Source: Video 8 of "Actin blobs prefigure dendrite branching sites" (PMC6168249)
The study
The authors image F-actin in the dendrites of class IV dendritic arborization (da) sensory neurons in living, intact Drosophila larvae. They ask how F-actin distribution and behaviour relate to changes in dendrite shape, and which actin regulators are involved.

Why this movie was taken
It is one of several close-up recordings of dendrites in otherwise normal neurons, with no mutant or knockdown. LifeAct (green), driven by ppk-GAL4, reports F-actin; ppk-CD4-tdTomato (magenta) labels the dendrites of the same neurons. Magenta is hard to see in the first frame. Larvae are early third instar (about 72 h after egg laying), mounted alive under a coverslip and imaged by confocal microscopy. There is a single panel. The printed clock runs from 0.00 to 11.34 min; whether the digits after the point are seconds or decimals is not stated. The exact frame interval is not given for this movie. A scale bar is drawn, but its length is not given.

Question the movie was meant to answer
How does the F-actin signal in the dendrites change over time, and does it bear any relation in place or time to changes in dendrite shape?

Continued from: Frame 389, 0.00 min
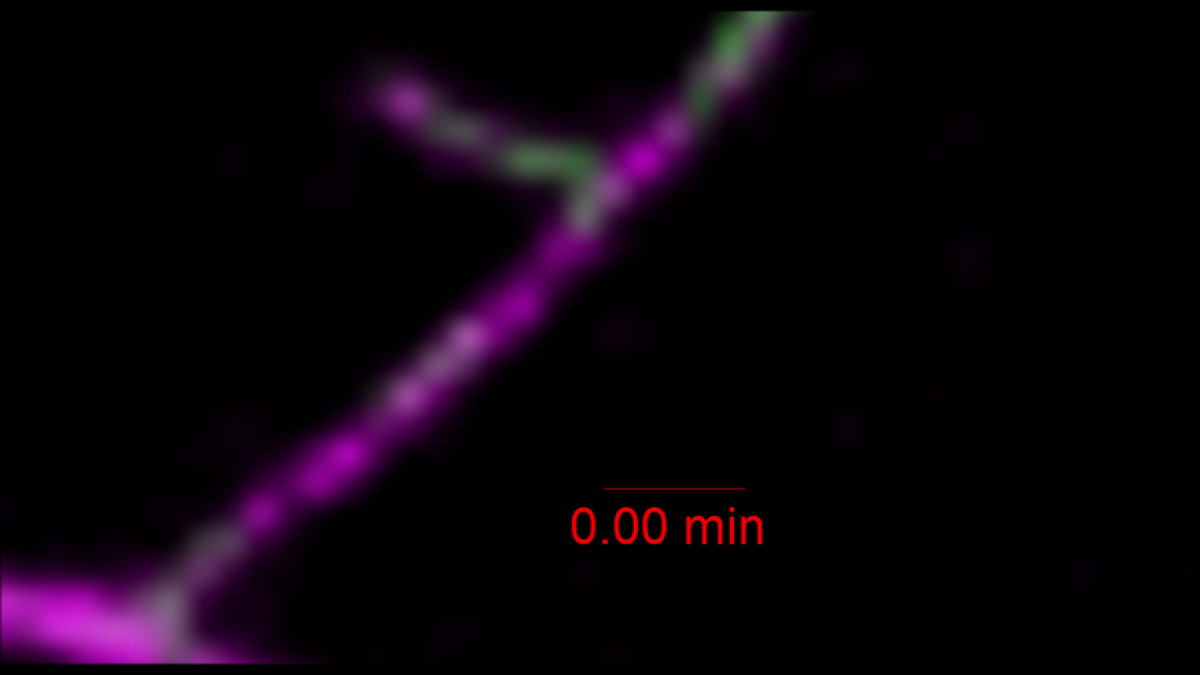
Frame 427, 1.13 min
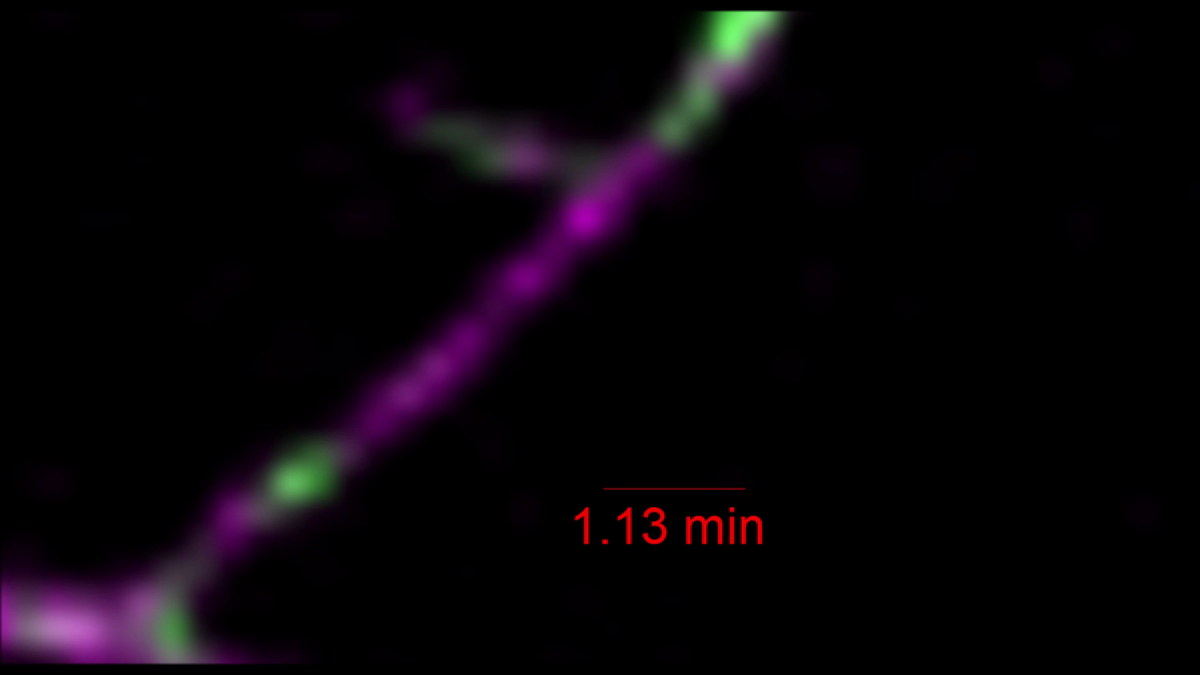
F-actin is relocating within an intact dendrite. The mid-shaft accumulation thins by 0.38 min and is largely lost by 1.13 min, yet CD4-tdTomato stays continuous there, so filament has left or disassembled while the shaft persists. A compact pool forms nearer the thick-branch junction, peaks at about 0.75 min and stays at the same site through 1.13 min. LifeAct rises there without a matching rise in membrane label, so local thickening does not explain it. It gains more than the mid-shaft loses, so local polymerization is likely, though fast transport from elsewhere may contribute. No membrane side branch emerges from this pool.

The side branch largely keeps its membrane length: its tip reaches slightly farther at 0.38 min, then returns near its starting position and dims. The shortening seen with LifeAct is thus mainly F-actin loss toward the tip. Within the branch, filament concentrates near the base, then its richest part lies farther out by 1.13 min, without clear net extension.

F-actin also nearly doubles in the shaft beyond the second branch point, so the changes are regional, not a uniform loss of focus.

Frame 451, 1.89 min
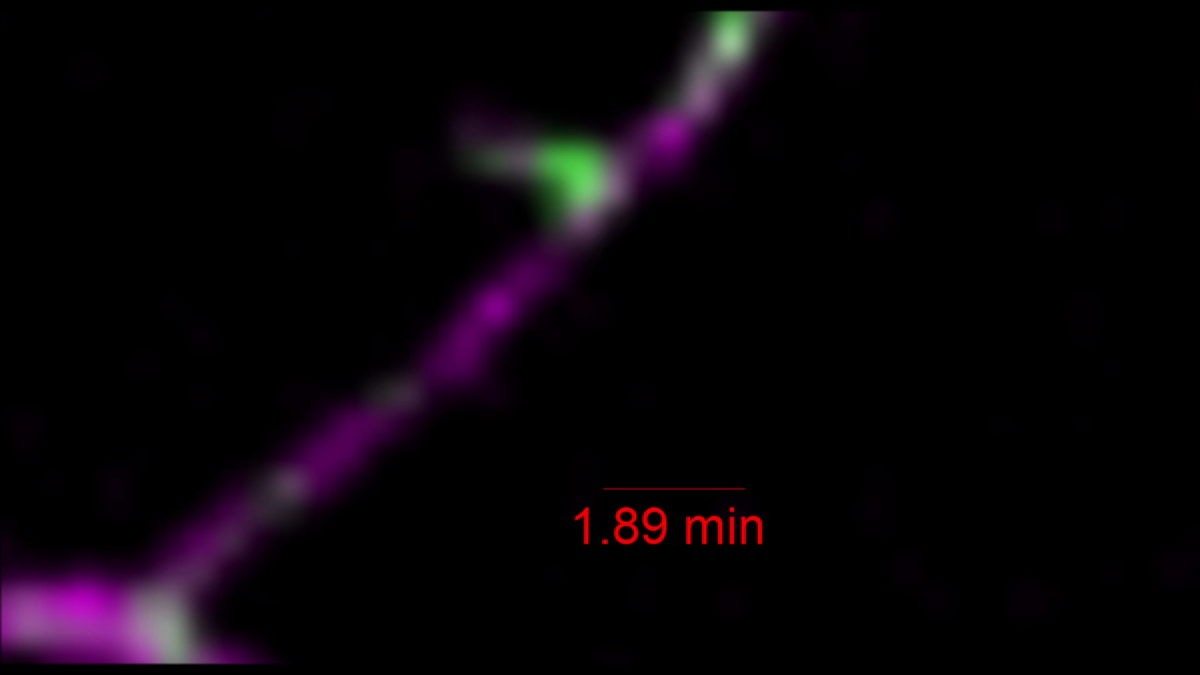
The side branch is now retracting while F-actin collects at its base. At 1.51 min its membrane still reaches nearly as far as before, although filament already fills the inner half and the branch point. By 1.89 min CD4-tdTomato as well as LifeAct has gone from the outer part, leaving a branch roughly a third shorter. This supports real retraction, as I inferred in the first pass, rather than an actin-emptied tip, though tilting out of focus could contribute.

The base enrichment far exceeds any rise in membrane label, so thickening alone does not explain it. F-actin may be polymerizing there or moving in from the outer branch and the distal shaft, where LifeAct falls by about a third; LifeAct cannot separate these. Because it begins before the shortening, it is not simply debris from retraction, nor does it yet drive outgrowth.

The pool nearer the thick-branch junction elongates toward that junction, then largely disperses, leaving continuous membrane and no branch, so F-actin can be cleared rapidly from a stable shaft.

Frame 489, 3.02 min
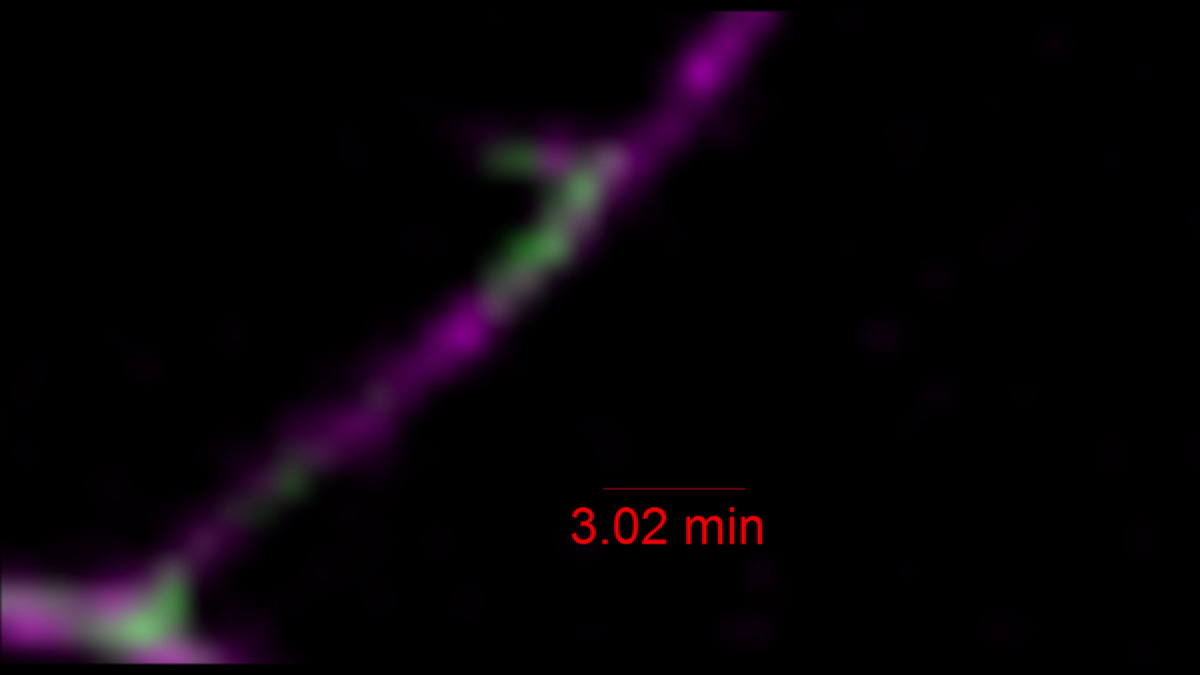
F-actin leaves the side branch and extends down the parent shaft toward the thick branch, while the branch itself persists. By 2.27 min filament runs continuously from branch to shaft. At 2.64 min the outer branch is nearly empty of F-actin yet clearly marked by CD4-tdTomato, close to its 1.89 min length, so the draw-in of its LifeAct-marked end is emptying, not retraction. A small filament patch reappears in the outer branch at 3.02 min without clear outgrowth.

The shaft accumulation's leading edge advances most between 2.27 and 2.64 min, then stalls, with no matching increase in membrane label. LifeAct summed over the side branch, branch point and adjoining shaft stays within about a fifth while its share in the branch halves, so F-actin passing from branch to shaft would account for much of the change. Assembly ahead with disassembly behind remains possible.

The site nearer the thick-branch junction flares at 2.64 min and fades by 3.02 min, and the distal shaft loses F-actin. Both keep continuous membrane, so F-actin is redistributed or cleared faster than dendrite shape changes; neither produces a branch.

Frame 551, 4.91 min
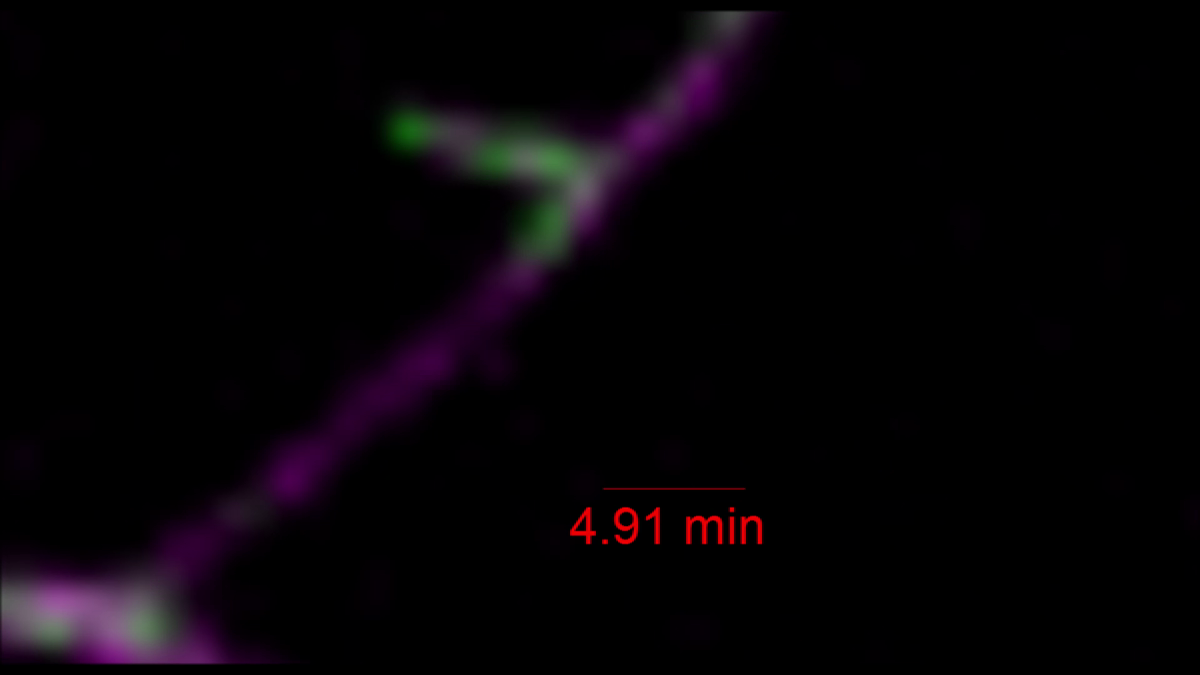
The side branch is regrowing, led by an F-actin pool that gathers at its base and enters it. By 3.40 min the shaft accumulation has largely drained, leaving a compact peak just on the thick-branch side of the branch point, while the branch is a short, F-actin-poor membrane stub. The peak lies at the branch base by 3.77 min and in the inner branch by 4.15 min; filament then reaches outward by 4.52 min and concentrates at the tip by 4.91 min.

CD4-tdTomato now shows that the branch lengthens, to roughly one and a half times the stub by 4.91 min, with LifeAct marking a tip well beyond the stub's former membrane end. This largely rules out my earlier alternative of refilling an emptied, full-length branch. LifeAct in the branch rises several-fold, more than the neighbouring shaft loses, so F-actin moving in is not enough and net assembly is likely. Actin polymerization probably pushes the membrane outward; any lengthening before 4.15 min is too small to order against the filling.

F-actin also spreads along the shaft on both sides of the branch point, where no new branch forms.

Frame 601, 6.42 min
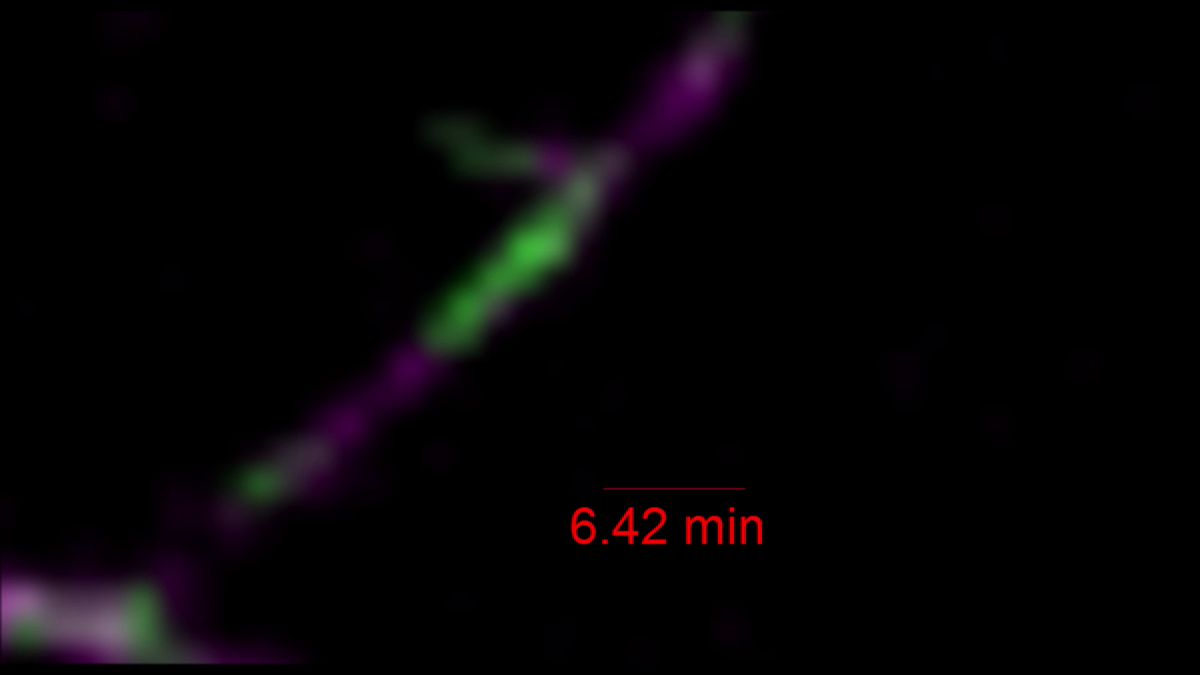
F-actin leaves the side branch and builds up in the parent shaft, and the branch shortens as it drains. The branch reaches its longest by about 5.66 min, with filament along its outer two-thirds while the base is already thinner in F-actin. By 6.04 min F-actin has nearly gone from the branch point, where CD4-tdTomato persists; the branch has lost over a third of its LifeAct, and its tip has drawn in by about a fifth. By 6.42 min both labels are missing from the outer end, leaving a dim branch shorter by about another fifth. Filament loss runs ahead of shortening in amount, but at this sampling their onsets cannot be ordered. CD4-tdTomato has also bleached to roughly half its starting level, so a faint tip could be missed.

Meanwhile two shaft patches appear by 6.04 min and merge into a bright rod by 6.42 min. Membrane label does not rise with it, so thickening is not the cause. The shaft gains about what the branch and distal shaft lose, which fits F-actin moving out of them, although local polymerization using recycled subunits would look alike. The junction-side site flares at 6.04 min, then weakens and elongates. Neither accumulation makes a branch.

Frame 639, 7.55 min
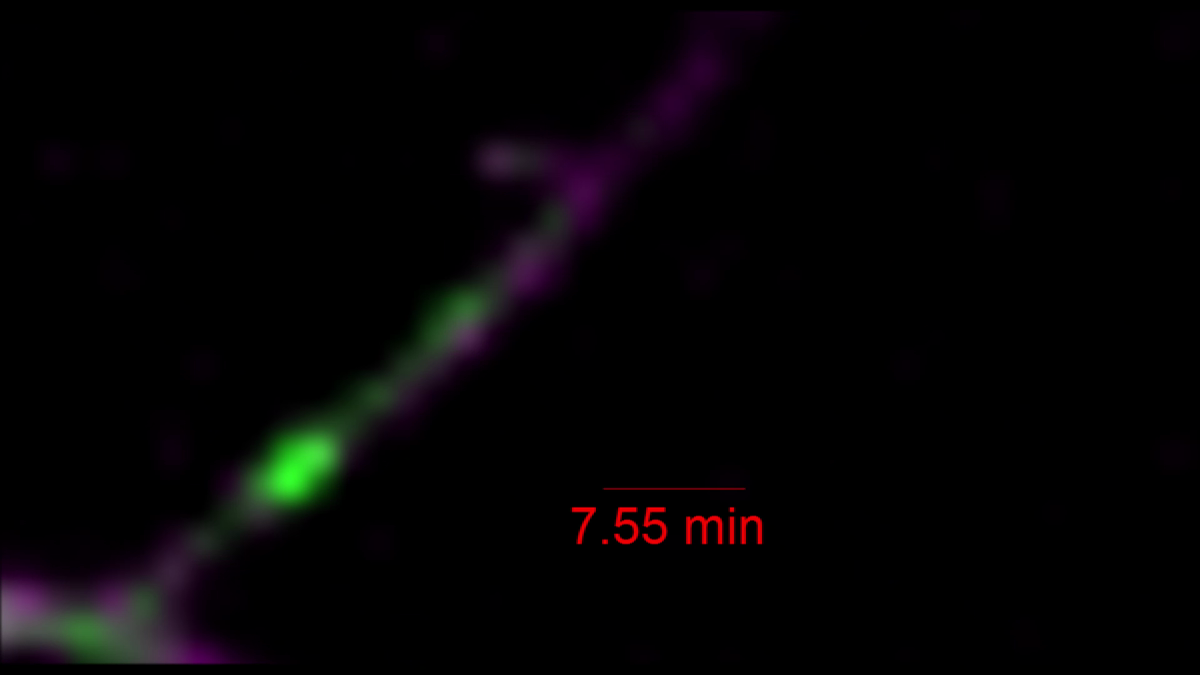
F-actin drains from the mid-shaft and builds up across the former gap, nearer the thick branch, while the dendrite itself stays intact. The accumulation's peak shifts toward the gap through 7.17 min as its trailing side thins. By 7.55 min the main peak is much farther along, next to the small junction-side pool, with thin filament and a weaker residual patch behind it. CD4-tdTomato spans the gap throughout and does not brighten with the new peak, so neither a break nor thickening explains the change. LifeAct summed over branch and shaft varies by only about 15% from 6.42 to 7.55 min while its peak moves steadily one way. This fits a largely pre-existing F-actin pool travelling along the shaft, with some local assembly on arrival; coordinated assembly and disassembly cannot be excluded.

The side branch keeps retracting. At 6.79 min membrane still marks its F-actin-poor outer end; by 7.17 min both labels are gone there, consistent with filament loss before membrane withdrawal, though the weakened membrane label limits this. The remaining stub holds to 7.55 min, joined to the shaft by an F-actin-poor membrane base. LifeAct alone thus overstates retraction at 6.79 min, but less at 7.17 min. The new peak forms no branch.

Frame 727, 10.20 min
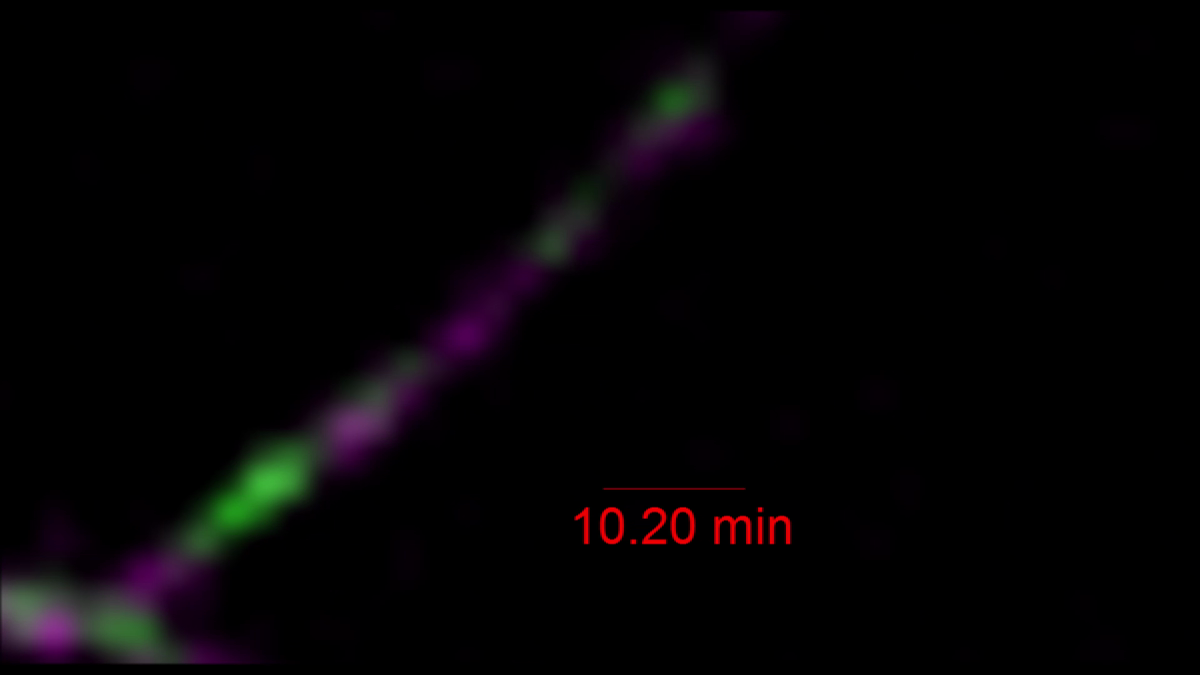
The side branch now retracts completely, and CD4-tdTomato supports what I could only infer from LifeAct. At 7.92 min F-actin refills the branch base while membrane still reaches about as far as before. By 8.30 min that F-actin has gone and only a short membrane stub remains; by 8.68 min neither label shows a branch, and none returns. CD4-tdTomato has bleached to under half, but the neighbouring shaft stays plainly visible, so a lost label alone does not explain this. A brief actin pool at the base evidently neither guarantees outgrowth nor prevents collapse.

Nearer the thick branch, the accumulation spreads into a rod by 8.30 min, then condenses by 8.68 min close to its 7.55 min site. It is most compact at 9.06 min and later lengthens toward the junction. Its peak stays almost stationary from 8.68 to 10.20 min, so the travelling pool has stalled here. Membrane label rises less than LifeAct, so thickening alone does not explain the later recovery, although both dip and recover around 9.44 min, probably with focus. The shaft there is still unbranched at 10.20 min, so F-actin has built up before any visible membrane protrusion.

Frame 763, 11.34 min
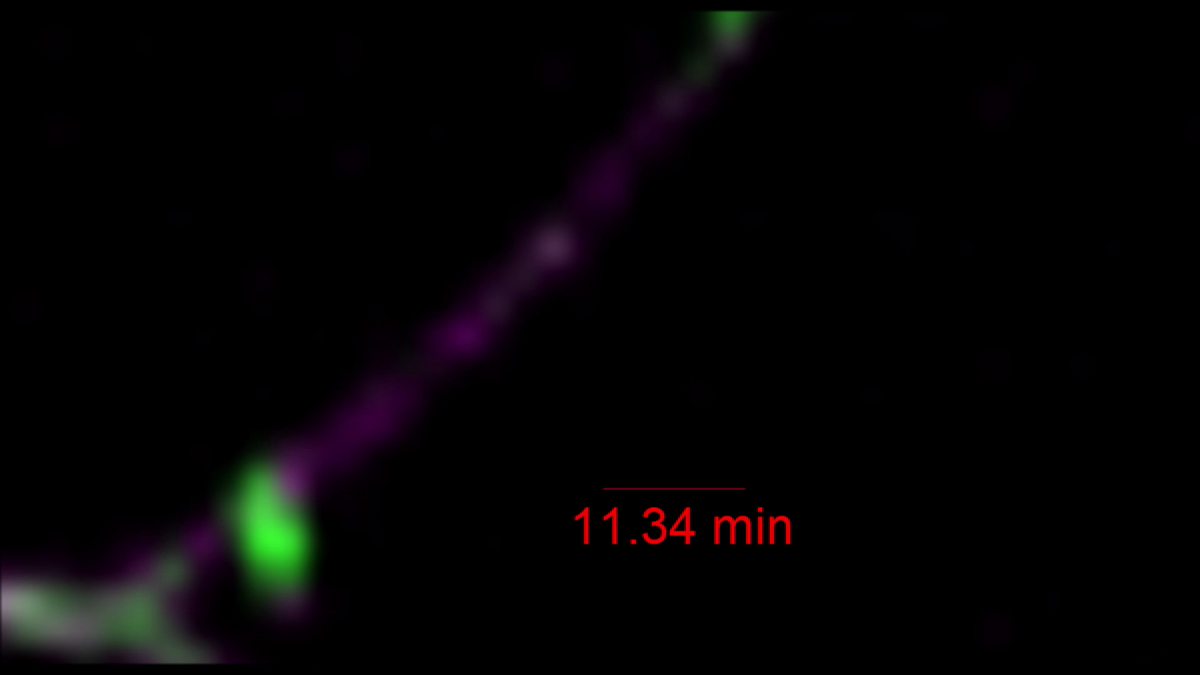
The neuron now starts a new side branch at the long-lived F-actin accumulation, and CD4-tdTomato supports real membrane protrusion, which my first pass could only infer. Filament recondenses into a compact core within the shaft by 10.58 min and bulges to one side by 10.96 min, with faint membrane label at the bulge's outer edge. By 11.34 min it forms a stout, F-actin-rich projection with weak membrane at its tip. Membrane label at the site nearly doubles over its preceding, bleached level while the shaft farther along does not brighten. The parent shaft's membrane continues on both sides, so the shaft has not simply bent.

F-actin gathers before the membrane moves, and at nearly the same place. LifeAct there rises by about 40% as the projection forms, so local polymerization probably drives it. The adjoining shaft also loses filament, so actin already in the stalled pool may feed the branch, perhaps after severing. Both routes are described in these neurons: F-actin puncta assembled in place, and pre-formed blobs that arrive and pause (PMC12516318).

The pool's travel, pause since about 7.55 min and compaction set it apart from the flares that faded unbranched, but one event cannot prove cause, and the branch's survival is not shown.

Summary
This class IV da dendrite keeps a continuous shaft while F-actin moves and is rebuilt within tens of seconds. F-actin occupies changing stretches, and the CD4-tdTomato pass (a replay of the same period) shows that the gaps between them are intact membrane. Early pools near the thick-branch junction flare and disperse without branching (0.38-3.02 min), while F-actin beyond the second branch point nearly doubles and then drains. The side branch shortens by 1.89 min, then passes F-actin into the shaft. F-actin next gathers at its base, enters it and reaches its tip as it regrows (3.40-4.91 min). After 5.66 min F-actin leaves the branch, which shortens in steps and disappears by 8.68 min. Meanwhile one main pool shifts along the shaft from near the second branch point toward the thick branch, arriving near its junction by 7.55 min. It spreads, recondenses and stalls there, compacts by 10.58 min, bulges by 10.96 min and projects as a new branch by 11.34 min. Movement of existing F-actin and local assembly and disassembly probably both contribute.

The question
The movie answers this partly. F-actin clearly redistributes: pools appear, fade, spread both ways and travel along a stable shaft. From 5.29 to 7.55 min LifeAct summed over side branch and shaft varies by about 20% as its peak moves, which fits a travelling pool. Shape changes often follow at the same place. F-actin enters the side branch as it regrows (3.77-4.91 min), falls faster than length as the branch shortens (5.66-6.79 min), and stalls at one shaft site for almost 3.5 min before a branch emerges there. The link is not obligatory: flares at 2.64 and 6.04 min make no branch, the base refills at 7.92 min yet the branch collapses, and at 1.51 min base enrichment precedes shortening. Another close-up from the study (Video 9) shows an F-actin spot in place from about 1.5 min before a branch emerges there near 4.2-4.5 min. In reviewed work, such enrichment precedes about 90% of new branches (PMC8534399). This dendrite, with a bleaching membrane label, shows order and place, not cause.

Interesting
1. The new branch arises near the site of earlier failed flares. This stretch may hold a lasting nucleation platform that succeeds only when F-actin stalls and compacts; Spire puncta sit at or near new branch sites in younger larvae (PMC12516318). Confidence is low to moderate. Test: image tagged Spire, Arp2/3 or cofilin with LifeAct across many sites, and relate flare duration to branching.

2. F-actin emptied from the outer side branch at 2.64 min without shortening, yet the drainage after 5.66 min went with withdrawal. Emptied membrane may survive briefly, with retraction depending on whether F-actin refills it or on adhesion to the epidermis or matrix. Confidence is moderate for the sequence, low for the mechanism. Test: disassemble actin locally in single branches, with and without reduced integrin adhesion, using a brighter, more stable membrane marker.

3. F-actin drains from the old branch as a pool travels to the site where a new one forms. One branch's F-actin may be handed on to build another. Confidence is low to moderate: the signals roughly balance until 7.55 min, but about half is lost by 8.68 min before the pool recovers. Test: photoconvert actin in a retracting branch and follow it.

